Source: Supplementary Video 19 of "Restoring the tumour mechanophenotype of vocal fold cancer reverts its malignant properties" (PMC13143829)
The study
The authors compare non-cancerous human keratinocytes (HaCaT, called NC) with patient-derived vocal fold cancer cell lines from an early (T1) and an advanced (T3) tumour. They study how the cells adhere, move and respond to mechanical forces, and test the role of laminin-binding integrins with blocking antibodies.

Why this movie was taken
It is the control for NC cells in a set of monolayer movies. The cells form a sheet on plastic coated with collagen and fibronectin, in growth medium with control IgG antibody (10 µg/ml); companion movies use integrin-blocking antibodies or the cancer lines. Single panel, greyscale transmitted-light images without fluorescent markers, Incucyte S3, ×20 magnification. Captioned as one image every 10 min for 24 h; the printed clock runs from 0 h to 22 h 40 min in the usable frames. No scale bar. Cell velocities in such movies were measured by particle image velocimetry.

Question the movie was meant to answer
How do NC cells move within a monolayer over about a day, how coordinated is their motion, and does either change with time?

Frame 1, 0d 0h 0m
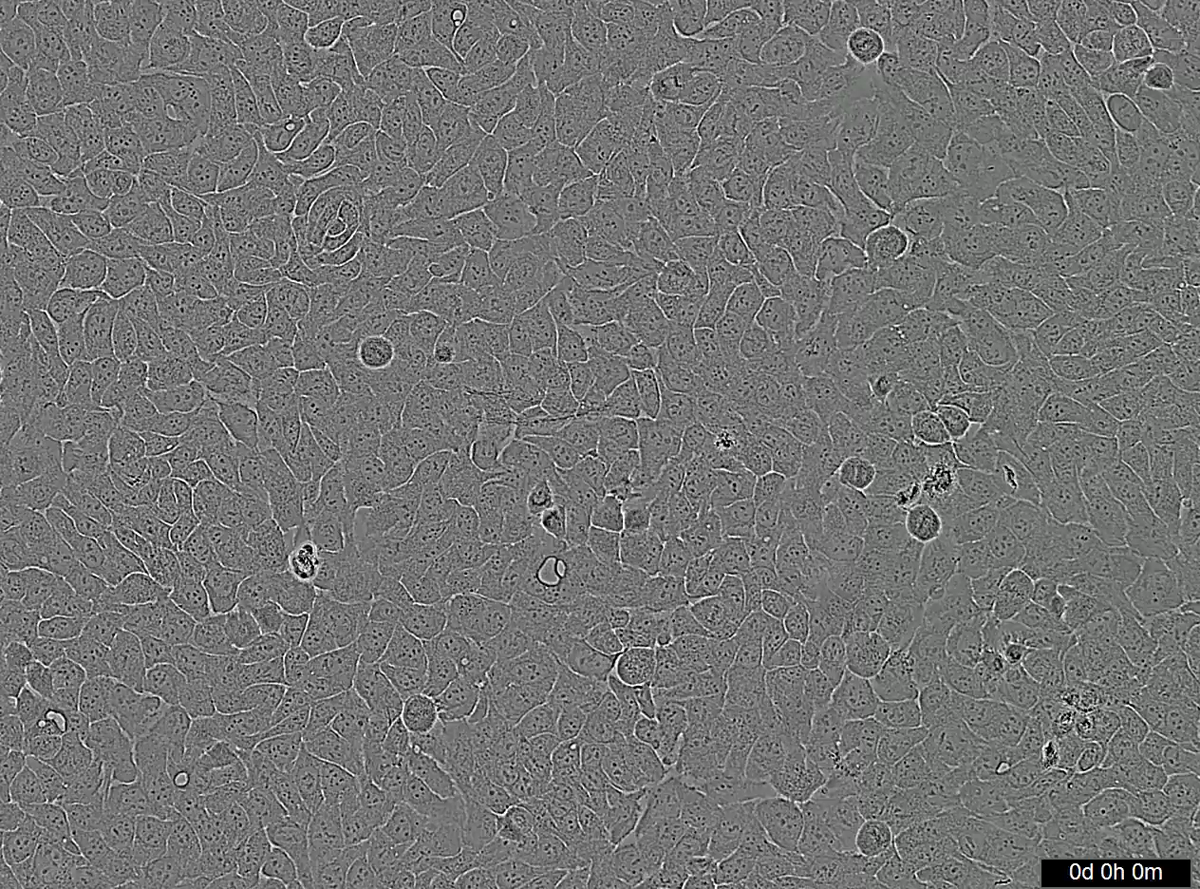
HaCaT keratinocytes form an epithelial sheet in which each cell is held to its neighbours by cadherin junctions and desmosomes and to the substrate by integrins. Here they sit on collagen and fibronectin, but keratinocytes also lay down their own laminin-332, which α6β4 and α3β1 integrins bind. In other epithelia, a cell in such a sheet moves by pushing thin lamellipodia under its neighbours and pulling on the matrix, while junctions pass that force on, so groups can flow together; crowding tends to slow this flow. Control IgG should leave the integrins working, so this movie sets the baseline for speed and coordination.

The sheet is already confluent or nearly so: polygonal cells meet along phase-bright borders, with nucleoli visible in most nuclei. Packing is uneven, with small, tight cells beside broader, flatter ones, some with thin, smooth margins that are probably lamellae, so there may still be room to spread and rearrange. Scattered rounded cells with sharp outlines are probably in mitosis, which would add crowding, while a few shrunken, granular bodies look like dying cells or their remains. One group of nested, curved outlines may be a cell enclosed by others. A single frame cannot show speed or direction.

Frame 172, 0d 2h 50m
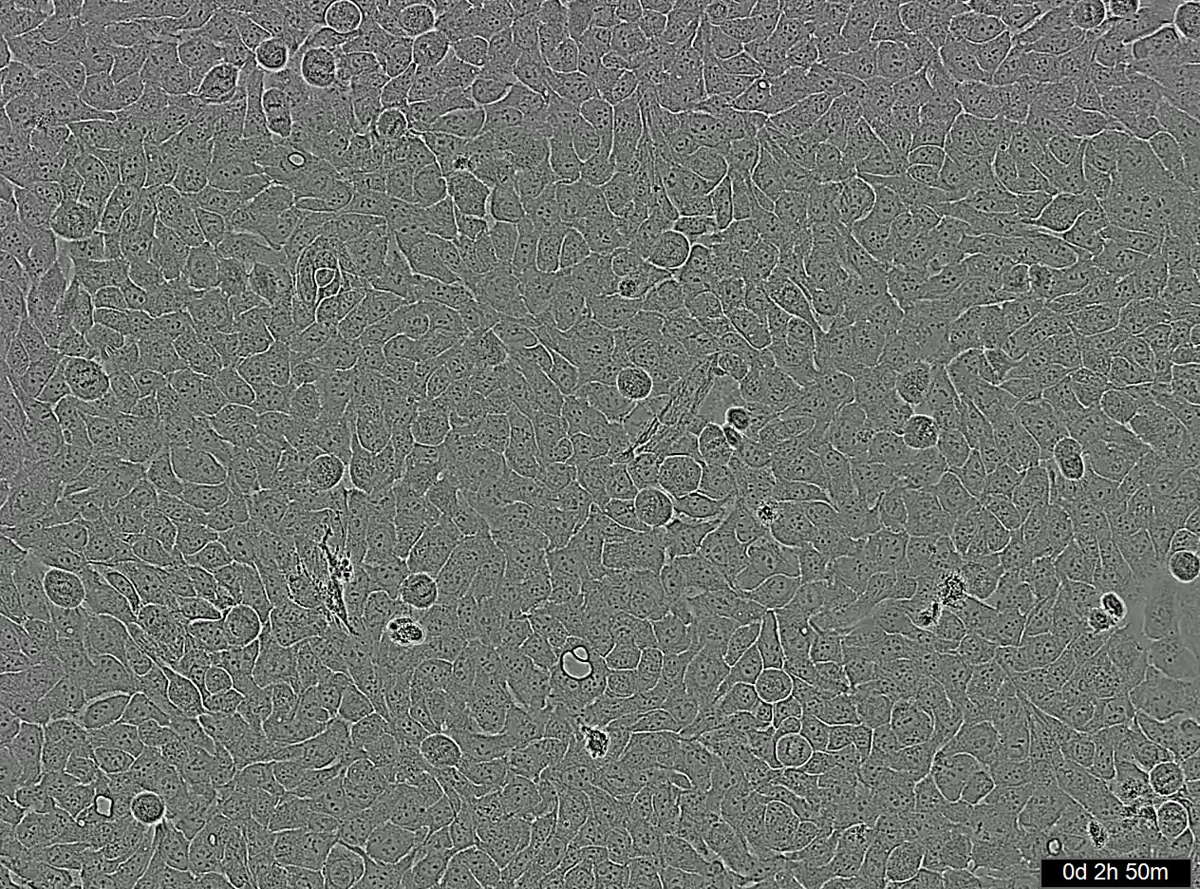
The sheet is flowing as a connected tissue and is speeding up: cells travel about half a cell width per hour at first and about 0.9 by 2 h 50 min. Recovery after handling or a response to fresh growth medium could explain this, but the movie cannot tell. Cells and clumps of debris share one general direction, yet by unequal amounts: the nested group moves by roughly one cell width, the vacuole-bearing cell by about two, and a debris pair farther across the sheet by two to three. Small stage drift could add a common shift, but these unequal distances mean that regions slide relative to one another while the cells remain in contact. Traction through integrins, shared across junctions, probably drives this, and short-lived gaps filled by thin, smooth cell margins suggest that cells still spread into free space.

Cell turnover accompanies the flow. Rounded cells show condensed chromosome plates, and one shows separating chromosomes, which supports the earlier reading of mitosis; rounded cells now appear more numerous. New dark, blebbed bodies are probably dying cells. The nested group stays intact, so it is a stable arrangement that the flow carries along.

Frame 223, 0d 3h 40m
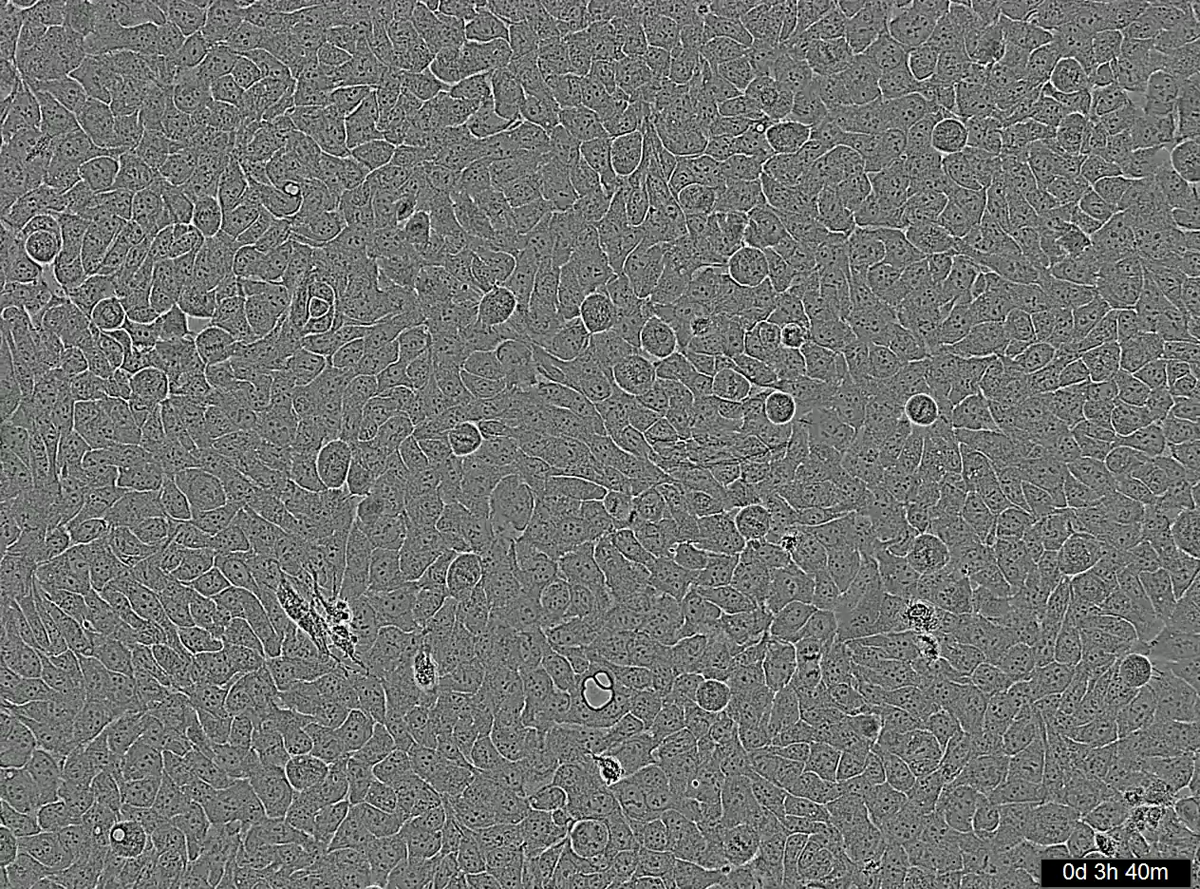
The sheet now flows faster and better aligned, at about one cell width per hour, with most regions heading the same way. The nested group, the vacuole-bearing cell and most debris clumps travel about two-thirds of a cell width in that direction. The remaining differences are small, and some come from debris that veers sideways and may be loose, so they say less about the cells than the shared stream does. A streaked, fibre-like structure swings from oblique to almost crosswise, mostly in the last 20 minutes, through about 45°. The cells around it do not turn with it: their patch rotates by only a few degrees. The structure is therefore probably a loosely attached thread or sheet of material lying on the cells, and its swings are poor evidence of shear within the epithelium.

Turnover remains brisk. One cell holds a metaphase plate for about half an hour, then smaller cells, probably its daughters, take its place. Several cells round up nearby, while two dark-bodied pairs disappear within minutes, perhaps by detaching.

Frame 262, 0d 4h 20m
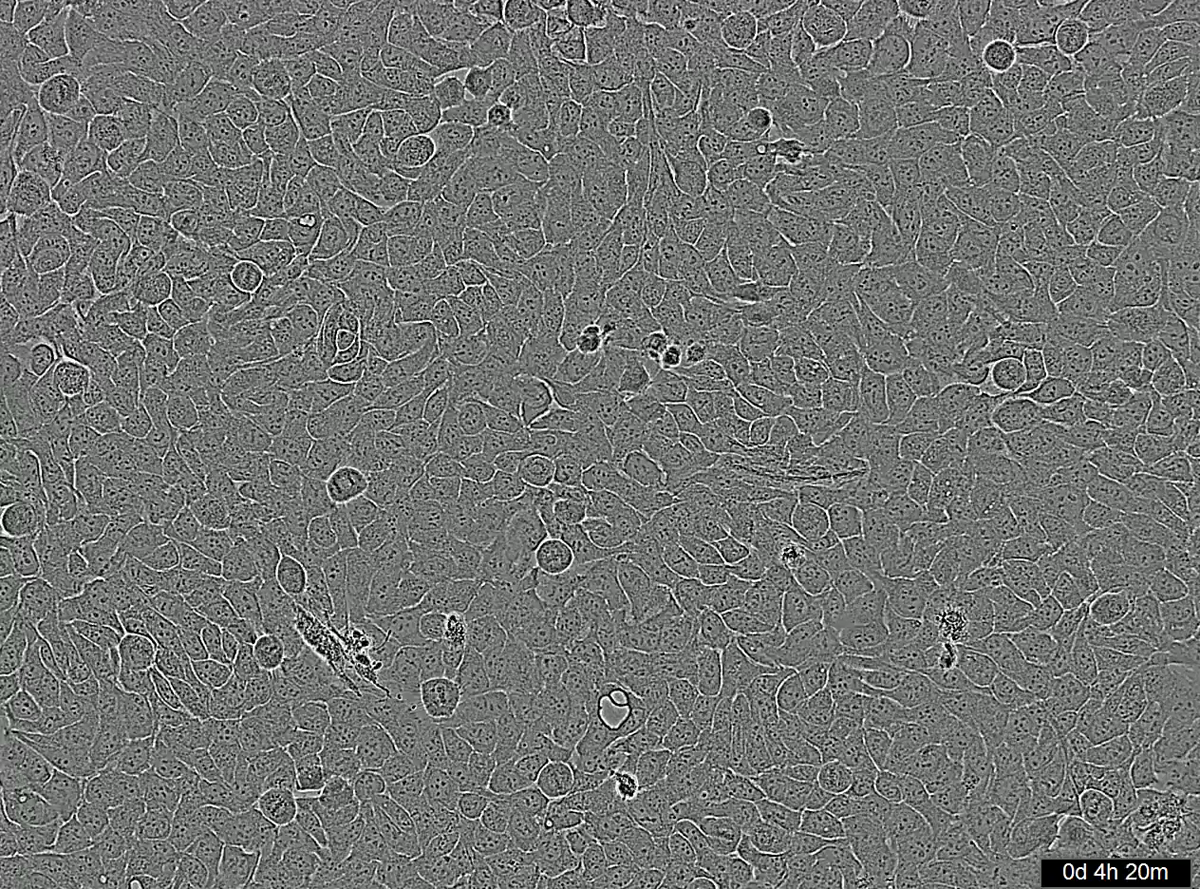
The sheet flows at its fastest so far, a little over one cell width per hour, and its cells stay well aligned while their shared heading begins to turn. The nested group advances about a cell width and the vacuole-bearing cell roughly half, so speed still varies locally, as expected if adhesion and junctions let neighbours slip past each other without the sheet tearing. The fibre-like structure moves well over one cell width crosswise and becomes straighter and almost level, faster than the cells beneath it travel that way, which fits loose material sliding over the surface.

Division is frequent and quick. Beside the fibrous debris, an ovoid cell rounds up, then shows what look like two separating chromosome sets about 40 minutes later. Two cells with metaphase plates become dark, lobed pairs within 10 minutes, and flat cells occupy their places 10 minutes after that. This corrects my earlier suggestion that such transient pairs were detaching: most are probably daughters blebbing through cytokinesis and respreading. Newly formed pairs near the centre fit this too, so I probably overestimated death.

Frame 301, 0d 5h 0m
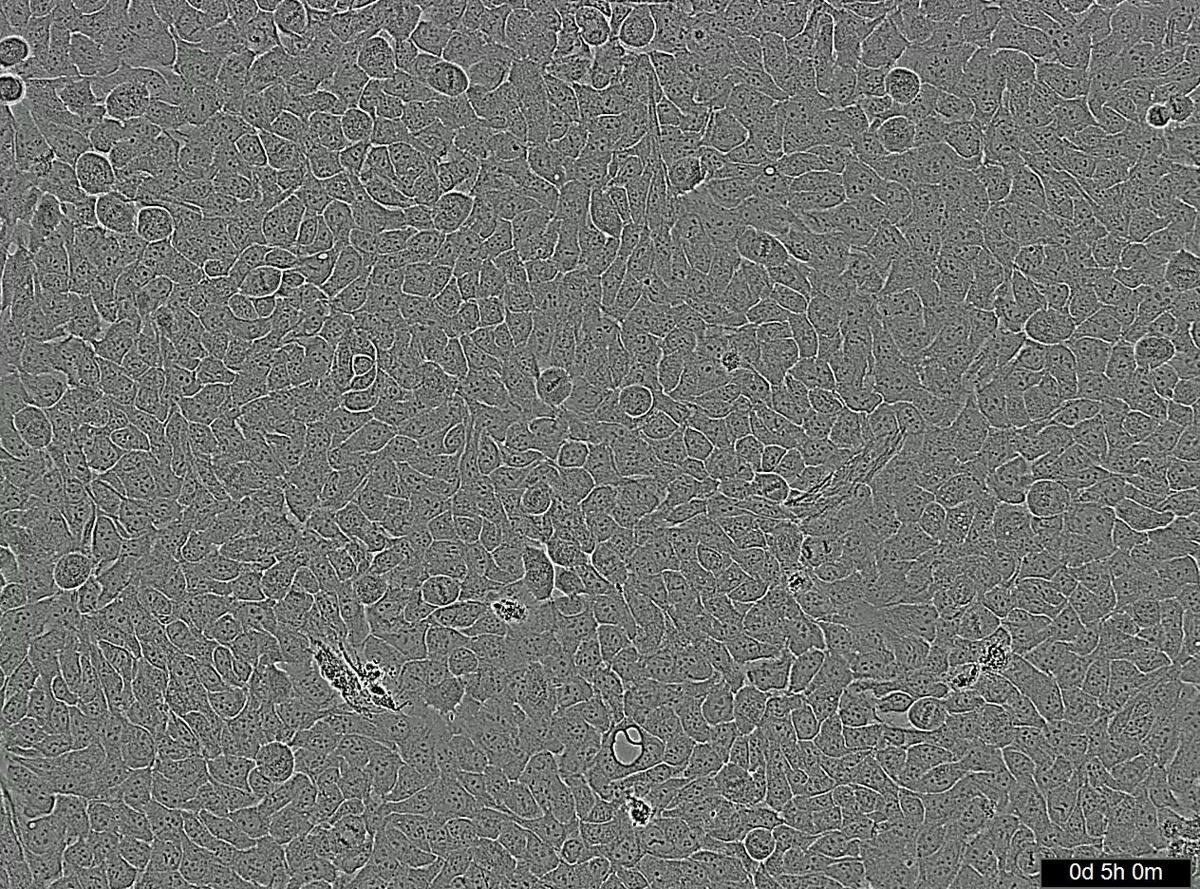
The sheet still flows at just over one cell width per hour and its cells are strongly aligned; the nested group, the vacuole-bearing cell and the fibrous debris advance together by about three-quarters to one cell width. Two pieces of surface material do not follow. The fibre-like structure, almost level 40 minutes ago, swings by about 40° within 20 minutes, while the cell rows beside it keep their orientation. The granular clump between the main landmarks moves more than a cell width crosswise, although the cells under it travel with the stream. Both therefore probably slide over the sheet, driven by contact with moving cells or by the medium, and neither shows that coordination is breaking down.

Mitosis repeats the timing seen before. Beside the fibrous debris, a cell holds its metaphase plate for at least 20 minutes, becomes a dark, lobed pair, then flattens within 10 minutes; another rounded cell divides into a small pair that also respreads. The dark central pairs likewise give way to flat cells, supporting cytokinesis. The nested group has lost some outer outlines but keeps its inner ones.

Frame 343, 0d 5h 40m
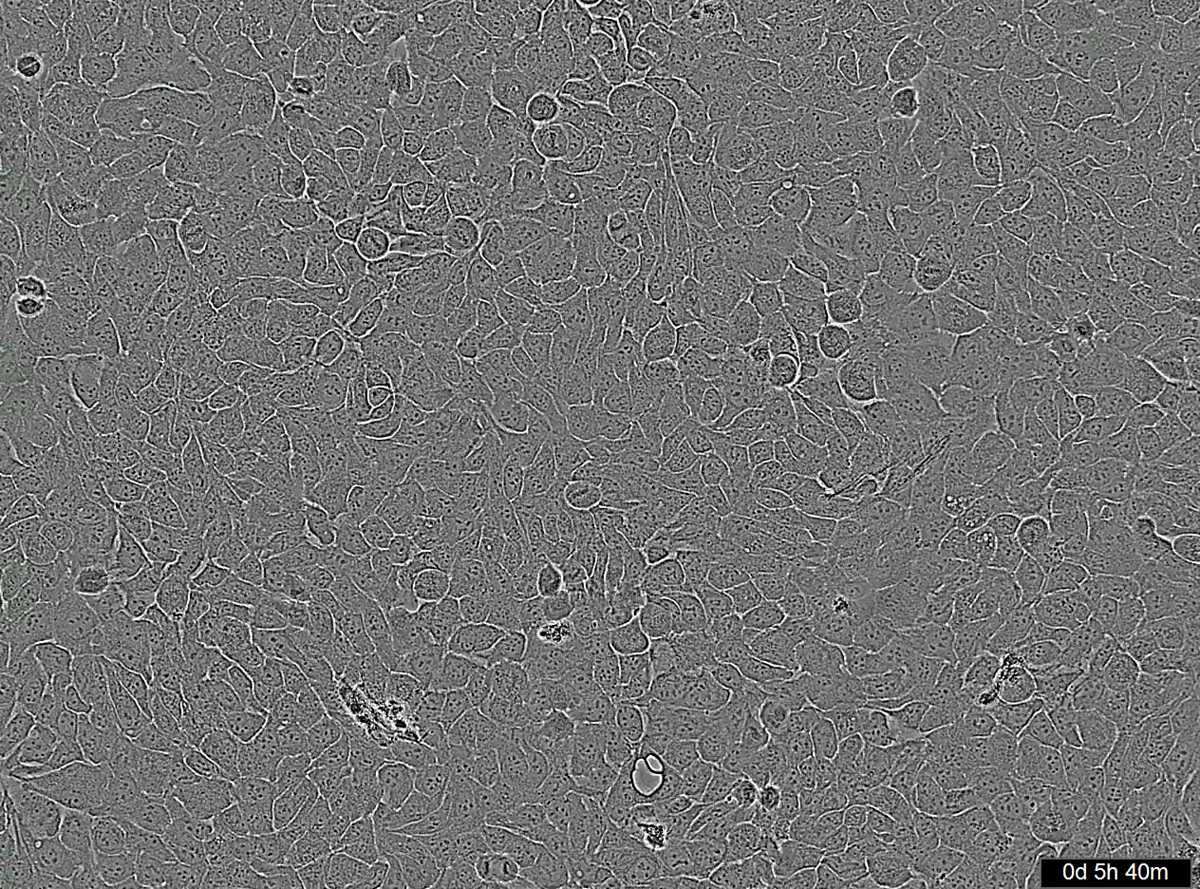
The sheet still flows without settling, at about one cell width per hour, and is now about as closely aligned as it has been. Its shared heading has turned by nearly 30° since about 3 h 40 min, so the cells are changing direction together rather than in separate groups; traction and junctional pulling passed between neighbours could do this. The nested group, the vacuole-bearing cell and the fibrous debris advance by about a cell width, while the central clump again slides crosswise over the cells. The fibre-like structure tilts back toward level and fewer of its streaks stand out, without the cells around it turning.

Mitosis is briefly remodelling the packing. A polygonal cell beside the central clump becomes a sphere within 10 minutes, stays round for about 20 more, then narrows. Cells crowded against it contort, and by the end narrow, elongated cells lie there instead, so neighbours probably absorb the shape changes without losing contact. Nearby, two other rounded cells divide at about 10 minutes, and flat cells fill their places within 10 minutes more; new dark pairs elsewhere are probably fresh daughters.

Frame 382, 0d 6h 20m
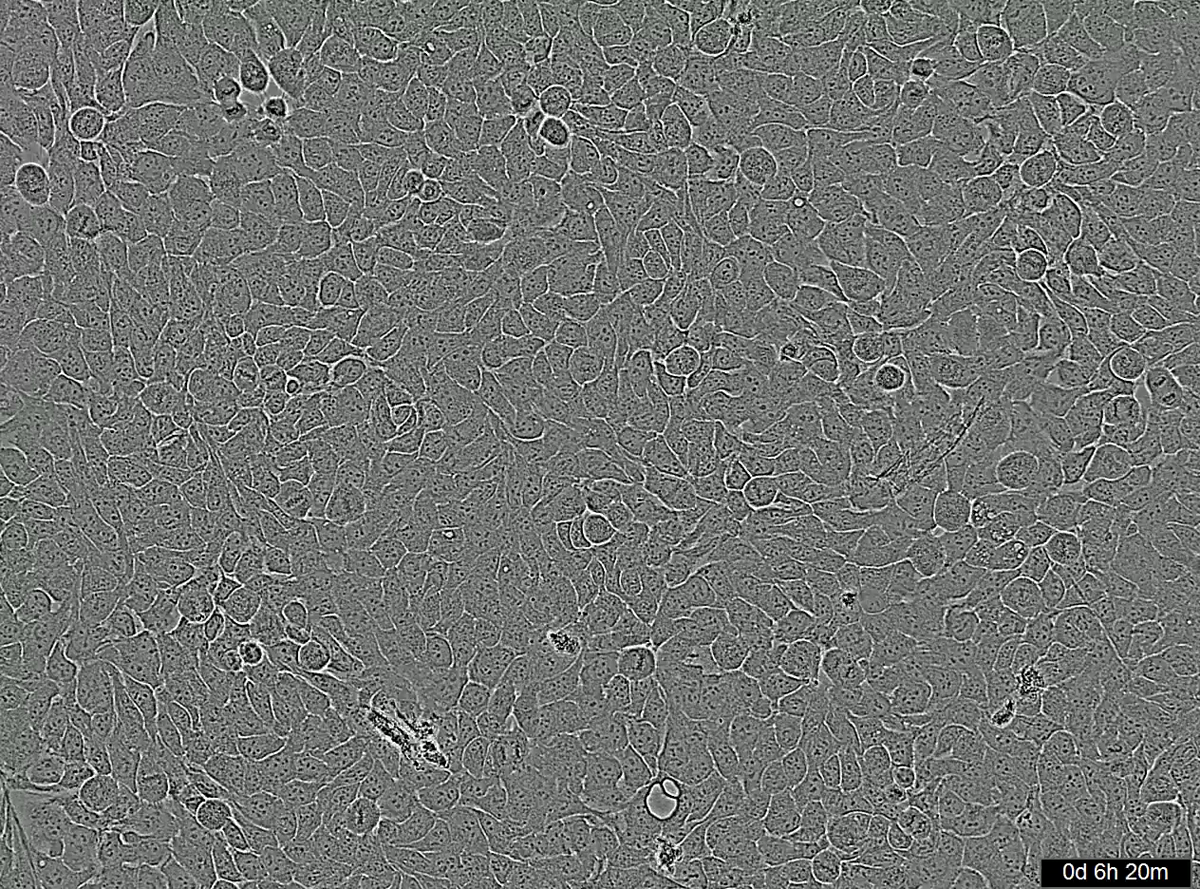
The sheet stays fluid and closely aligned, although it is beginning to slow, from just over to just under one cell width per hour. Its shared heading keeps turning: the nested group and the fibrous debris advance together by about a cell width and the vacuole-bearing cell by slightly less, now more crosswise than before. Different parts of the sheet travel at almost the same speed. The central clump barely advances while cells move on beneath it, and the fibre-like structure travels more than a cell width and steepens, so both still behave as loose material rather than as markers of cell slippage.

Divisions are continuing without lasting breaks in the sheet. Beyond the fibre, a cell with a metaphase plate stays round for 10 minutes, is a dark pair at 20 and gives way to flat cells by 30. A broad cell nearby contracts into a compact sphere within 20 minutes and stays round, so it is probably in mitosis. Spaces that open beside rounded cells farther out contain thin, smooth margins, probably neighbours' lamellae.

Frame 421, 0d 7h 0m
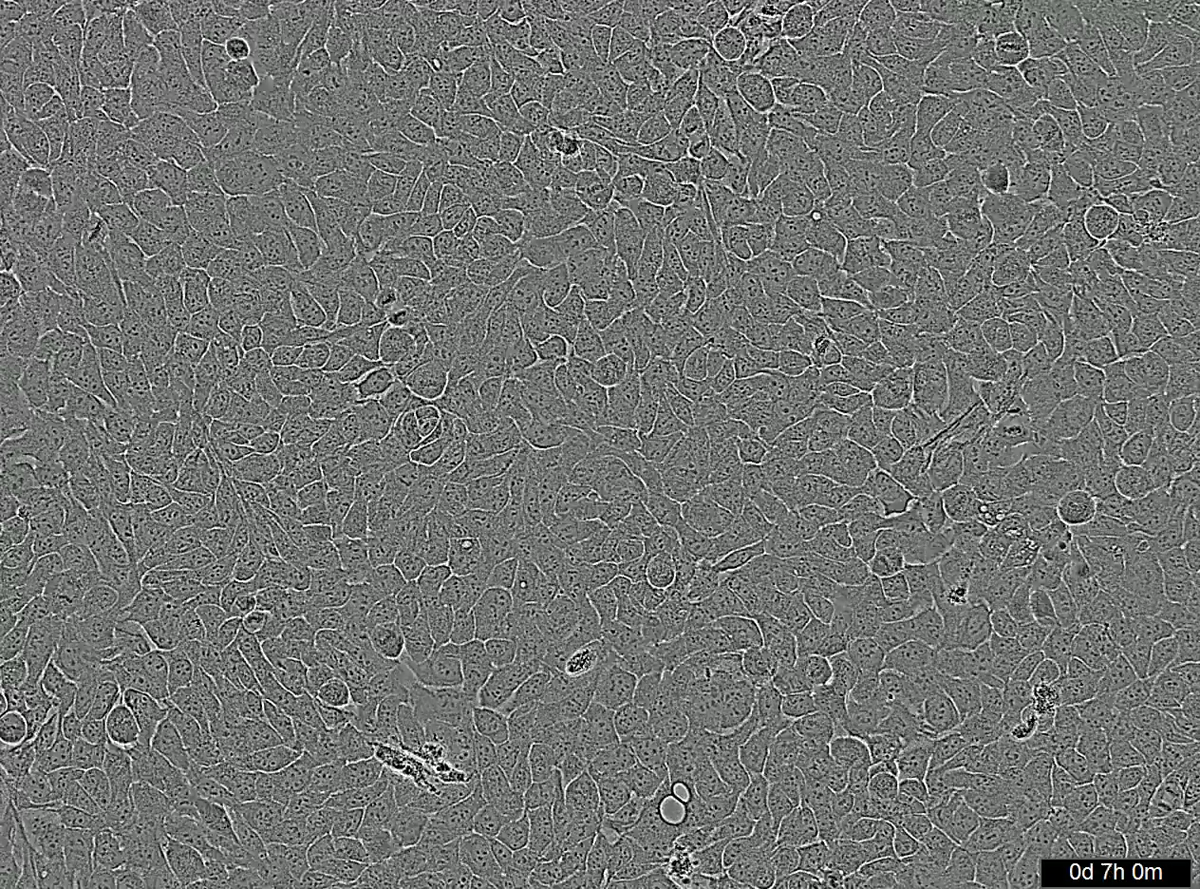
The sheet remains fluid but is clearly slowing, to about 0.8 cell widths per hour, and it slows at much the same rate in all regions. The nested group, the vacuole-bearing cell and the central clump move in a similar direction by roughly half to two-thirds of a cell width, with the shared heading turned still further crosswise. The fibrous debris swings toward level, mostly within 10 minutes, and the fibre-like structure steepens, then tilts back; the cells around the debris do not show a matching turn, so it too may be attached at only a few points. A small dark speck travels steadily crosswise by about three cell widths while vesicle-filled cells nearby barely shift, as expected of loose debris sliding over the sheet.

A wave of divisions is resolving. The sphere beyond the fibre becomes a dark pair within 10 minutes and flattens by 20, confirming mitosis, and the metaphase cell on the fibre's other side does likewise. Rounded cells now look fewer, and thin, smooth cytoplasm fills spaces beside them, so respreading daughters and neighbours probably keep the sheet closed. Another cell beside the fibre has just formed a metaphase plate, so proliferation continues.

